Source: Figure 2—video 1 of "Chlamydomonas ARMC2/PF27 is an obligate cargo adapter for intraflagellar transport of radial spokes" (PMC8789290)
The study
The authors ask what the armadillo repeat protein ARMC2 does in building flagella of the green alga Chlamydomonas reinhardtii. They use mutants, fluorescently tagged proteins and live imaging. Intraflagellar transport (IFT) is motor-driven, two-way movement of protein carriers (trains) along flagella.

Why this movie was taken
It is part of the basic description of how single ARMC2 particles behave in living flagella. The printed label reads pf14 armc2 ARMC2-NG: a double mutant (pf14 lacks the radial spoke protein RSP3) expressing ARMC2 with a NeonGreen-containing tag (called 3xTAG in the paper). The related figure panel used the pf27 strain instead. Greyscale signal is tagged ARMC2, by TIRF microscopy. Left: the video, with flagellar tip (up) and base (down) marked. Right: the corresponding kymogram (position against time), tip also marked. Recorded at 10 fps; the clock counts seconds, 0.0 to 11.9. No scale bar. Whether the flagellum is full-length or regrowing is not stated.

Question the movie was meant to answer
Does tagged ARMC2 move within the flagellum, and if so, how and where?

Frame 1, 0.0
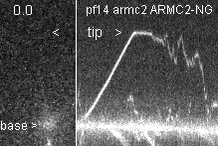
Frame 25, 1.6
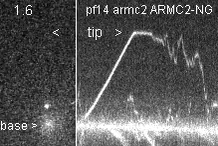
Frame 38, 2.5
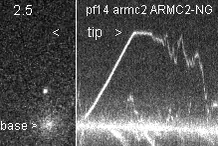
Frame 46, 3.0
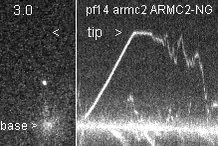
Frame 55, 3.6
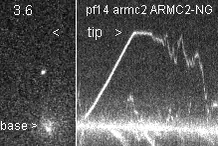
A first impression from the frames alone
ARMC2 repeatedly enters the lower shaft without a train and goes back. Seen: short ARMC2 visits that stop, blur and return, most clearly at 0.1–0.5 s (to about 30–45%) and 5.1–6.3 s (to about 30%), with weaker ones at 8.2–8.4, 9.1–9.8, 10.1–10.3 and 11.3–11.5 s. The kymogram shows matching peaks and near-vertical streaks above the base. The only steady one-way run starts at 1.0 s. Established: soluble proteins can enter flagella by diffusion, whereas IFT cargo moves steadily. Inference: the base admits free ARMC2 but diffusion rarely takes it far, so IFT may matter for delivery to the distal flagellum rather than for entry itself.

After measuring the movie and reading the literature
Transport adapter ARMC2 also wanders into the flagellum
In one algal flagellum, the transport adapter ARMC2 was seen four times in the lower shaft, moving unlike a transport train and at least once dropping back to the base, which fits ordinary diffusion from the base, although neither the entry step nor the absence of a train was tested.

What cannot be tested comes first. No IFT protein is labelled, IFT was not stopped, and the bright pool hides the gate. No clear repeat was found in three other movies. The finding rests on one flagellum.

ARMC2 is the adapter that hooks radial spokes onto IFT trains. The movie was made to show one particle that rides to the tip, waits and diffuses back. The finding concerns fainter signals near the base. Of six listed visits, four stand above noise; off-axis strips gave 1 false hit in 1,440 strip-frames. Two listed visits do not pass. The first begins as the recording starts, and return is followed in full only once.

They do not look like moving trains. Single-frame steps reach about 7 px in three visits, against 1.8 px for the train in the same flagellum. Artificial spots moved at train speed through the same haze never gave such steps when as bright as the 9.4 s visit, but sometimes did when as faint as parts of the 11.4 s one. So two visits are secure and a third is likely.

Did they start at the base? Nothing was detected higher up before three of the four, with 98% sensitivity to a diffusing spot in single frames. In the paper's bleaching experiment, one panel seems to lack proximal visits after the pool is bleached; the other, in pf14 armc2, shows proximal ARMC2 throughout. Base entry is therefore likely, not shown.

The wider interpretation is weaker. Diffusion with loss at the base predicts mostly shallow visits: 32% of those seen at 14% depth reach 45%, and 14% reach the tip. Figure 2Ca, the same recording continued, shows an excursion to nearly 90% of the length. So 'diffusion rarely takes it far' is not supported, and the role of IFT in entry is untested.

One particle stopped for half a second. Diffusion alone would do that in about 3 to 16% of visits, depending on the rate assumed, and the test was made after the fact. Stationary proximal ARMC2 is already plotted in the paper.

The source states that ARMC2 diffuses in flagella and plots this very visit without comment. The nearest known result is tubulin, which enters by IFT and by diffusion; BBS3 enters by diffusion and kinesin-II returns by it. This is a new example of a known kind. A by-product: the panel is headed pf27 but the video says pf14 armc2, so one label is probably wrong.

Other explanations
1. ARMC2 already in the flagellum (returning from the tip, or resident and dark or blinking) seen only near the base: 0.2. For: the paper reports diffusive return; long-lived proximal ARMC2 in Fig. 5 supplement 1D, pf14 armc2; 0.1 s visit has no history. Against: nothing upstream before 3 of 4 visits at 98% single-frame sensitivity.
2. Short train rides then unloading: 0.1. For: unloading and rebinding mentioned, not shown; the stall could be a paused train. Against: step sizes.
3. Spots in the cell body or pool, or vertical motion in the TIRF field: 0.1 for the two deep visits, about 0.3 for the 9.4 and 11.4 s ones. Against: on-axis, up to 32-46%.
4. Noise, drift or repeated frames: under 0.03 for the two main visits.
5. Crossing from the other flagellum through the pool: cannot tell.
These overlap and do not sum to one.

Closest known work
Nearest: PMC4519115 (opened, abstract): GFP-tubulin enters Chlamydomonas cilia as IFT cargo and by diffusion. Same dual route; different protein, not an adapter. Left as new: suggestive single-molecule tracks for the adapter ARMC2 in one flagellum.
PMC8789290 (source, opened by passages): diffusion of ARMC2 stated and this event plotted; base entry not analysed.
PMC7963478 (opened by passages): BBS3 enters cilia by diffusion and does not ride IFT.
PMC5662288 (opened by passages): KAP-GFP rides out by IFT and diffuses back, D 1.7-1.8 um2/s (here about 1.1 apparent, post-tip); return, not entry.
PMC7595284, PMC6215392: search results only, not opened. Hunter et al. 2018 (IDA3): cited in the source, not found or opened.

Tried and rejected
Noise, by off-axis strips. Drift and file repeats. Train-speed motion with localisation error, by injection: rejected for 2 of 4 visits, not excluded for the faint 11.4 s visit, not testable for 0.1 s. Particle from above: none seen before 3 of 4. Copy number from brightness: unusable, because of blur and pool. Repeat in three movies: none clear. Link between the return at about 0.5 s and the IFT run from 1.0 s: untestable, hidden by the pool.

